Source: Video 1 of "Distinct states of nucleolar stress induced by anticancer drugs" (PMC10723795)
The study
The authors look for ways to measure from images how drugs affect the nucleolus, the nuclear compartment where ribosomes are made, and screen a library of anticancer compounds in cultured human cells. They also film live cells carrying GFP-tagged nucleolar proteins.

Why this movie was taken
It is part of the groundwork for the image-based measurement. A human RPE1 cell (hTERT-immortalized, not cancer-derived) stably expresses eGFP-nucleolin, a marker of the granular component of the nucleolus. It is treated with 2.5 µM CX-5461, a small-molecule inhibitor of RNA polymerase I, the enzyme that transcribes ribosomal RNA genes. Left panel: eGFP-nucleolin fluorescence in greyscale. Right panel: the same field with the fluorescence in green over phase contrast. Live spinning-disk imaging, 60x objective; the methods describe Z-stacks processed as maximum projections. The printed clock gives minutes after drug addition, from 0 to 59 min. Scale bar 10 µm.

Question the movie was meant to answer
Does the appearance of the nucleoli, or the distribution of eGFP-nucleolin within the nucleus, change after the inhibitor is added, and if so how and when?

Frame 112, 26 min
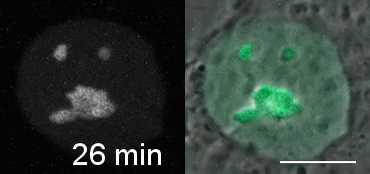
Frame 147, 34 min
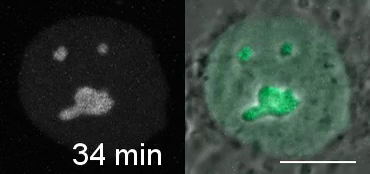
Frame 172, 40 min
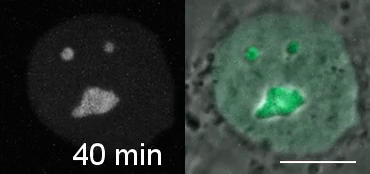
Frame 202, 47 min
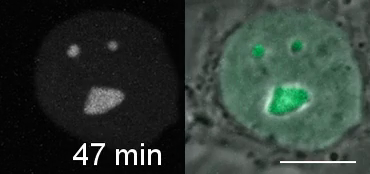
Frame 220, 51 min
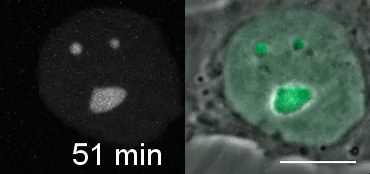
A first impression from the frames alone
The large nucleolus loses much of its area in the second half hour, but nucleoplasmic nucleolin no longer rises. Seen: after about 26 min the outlined area keeps falling, brightness changes little, and the nucleoplasm stays steady, then dims slightly near 56 min. If area loss meant loss of nucleolin, the nucleoplasmic pool should keep rising as it did early on. Possible explanations: the body thickens as it rounds and keeps its nucleolin; nucleolin is released but exported, degraded or bleached; or the lost volume is mostly material other than nucleolin. The maximum projection cannot separate these. The brighter small nucleolus shrinks after it is already round, which argues that thickening is not the whole answer.

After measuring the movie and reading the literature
Nucleolus keeps shrinking after nucleoplasmic signal levels off
In one filmed cell, after a drug stops ribosomal RNA synthesis, the nucleolus keeps shrinking for an hour while the fluorescent nucleolin around it stops rising at about 26 minutes, a mismatch that modest uncorrected bleaching plus rounding-up could explain but that this movie cannot settle.

What cannot be tested comes first: there is no untreated nucleolin movie, Z-stack or dry-mass measurement, so the cause of the mismatch is inferred from one cell.

The observation holds. Between 26 and 59 min the large nucleolus loses 57% of its projected area, and a second threshold agrees. The nucleoplasmic signal, which rose 54% by 26 min, is flat until about 38 min and ends about 8% lower. That final dip is no larger than a temporary dimming earlier in the movie. Shrinkage runs at nearly the same rate in both halves; what stops is the nucleoplasmic rise. The body's brightness rises about 11%.

Must nucleolin be missing? Not necessarily. By 26 min much of the release has already happened. Calibrating on the first 20-30 min predicts a final nucleoplasm 12-15% brighter than seen; calibrating on only 14 min makes the gap 21-23%. A decay of about 0.5% per time point closes it. Early signal losses in two other nucleolin movies are of that order or larger, but one later recovers and both cells are changing, so they are not controls. The paper describes bleaching correction for FRAP only.

Evidence against bleaching as the whole answer deserves equal weight. In the NPM1 movie with the same drug, the nucleoplasm also levels off at about 24 min, does not decline afterwards, and nucleolar signal is retained while area falls. There the plateau reflects retention and concentration. In this movie the ratio of nucleolar to nucleoplasmic signal, insensitive to uniform bleaching, rises after 26 min in 2 of 3 nucleoli and falls in 1 of 3. The one that falls is the brighter small nucleolus, which keeps shrinking when nearly round, supporting the reader's point that thickening is not everything. Complete retention in the large body would need about 1.85-fold more depth. No sustained rise appears outside the nucleus, though dilute export would escape, and degradation looks like bleaching.

I therefore favour continued compaction with some further release, masked by modest signal loss, at about 55%, with retention by thickening or loss of other material at about 30%.

The source shows the main facts already. Fig. 1A displays this cell and plots ten whose nucleoplasmic nucleolin peaks near 38 min and eases; shrinkage is in the caption. Nucleolar area loss under CX-5461 is also published in HeLa. What remains is an area trace and a rough budget, plus an untested idea of a late compaction phase, seen in 1 of 1 NPM1 cell and divided among the three nucleoli here.

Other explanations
1. Compaction with nucleolin retained, by thickening or by loss of other material (about 30% as the main cause; these two are not separable here). For: the bleach-insensitive ratio rises in 2 of 3 bodies; NPM1 in Video 6 is retained while area falls; phase halo and darkness grow. Against: ratio falls in 1 of 3 bodies, the one nearest to round; full retention in the large body needs about 1.85-fold greater depth (arithmetic); a volume-conserving fit has the worst residual (0.91 versus 0.60-0.67) and needs negative bleaching. Area-times-phase-deficit stays about 30-35k in Video 1 (for) but falls about 26% in Video 2 from 26 to 59 min (against); the measure saturates, so it decides nothing.
2. Nucleolin exported or degraded (about 10%). Test run: ring outside the nucleus versus far background, 4.90 versus 4.82 at 26 min and 4.79 versus 4.62 at 59 min, with a passing difference of about 0.4 at 44-50 min. No sustained rise, but dilute export would be missed. Degradation cannot be told from bleaching.
3. Segmentation, drift or cropping (about 5%): two thresholds agree on area; drift could explain the last 8% of dimming but not the end of the rise.

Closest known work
PMC10723795 (source, opened) is nearest: plots the nucleoplasmic plateau and shows the shrinkage. Left as new: an area trace and a rough budget for one cell, which is a measurement, not a finding.
PMC9385865 (opened, passages): CX-5461 in HeLa reduces nucleolar area from about 15-20 min to 1 h; same shrinkage, no nucleolin budget in the passages read.
PMC13743745 (opened, passages): BMH21 lowers nucleolar and raises nucleoplasmic nucleolin, NPM less affected; fixed endpoints, no time course.
PMC6679011 (opened, passages): optical tomography of nucleolar volume and refractive index, including actinomycin D; right method, different drug and cells, result itself not in the passages read.

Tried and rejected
Repeated frames: collapsed to 61 time points. Threshold artefact: rejected, two agree. Background drift: flat after 26 min. Dilution by nuclear swelling: nuclear area about 17.8k px at 26 min and 17.6k at 45 min, rejected. Phase contrast as dry mass: saturated, and the two movies disagree. Video 6 nucleolar totals after about 40 min: not used, since saturated pixels rise from 18 at 29 min to 170 at 57 min and about 400 later. Video 5 as bleaching control: non-monotonic, and one late segmentation failed, so only a lead.

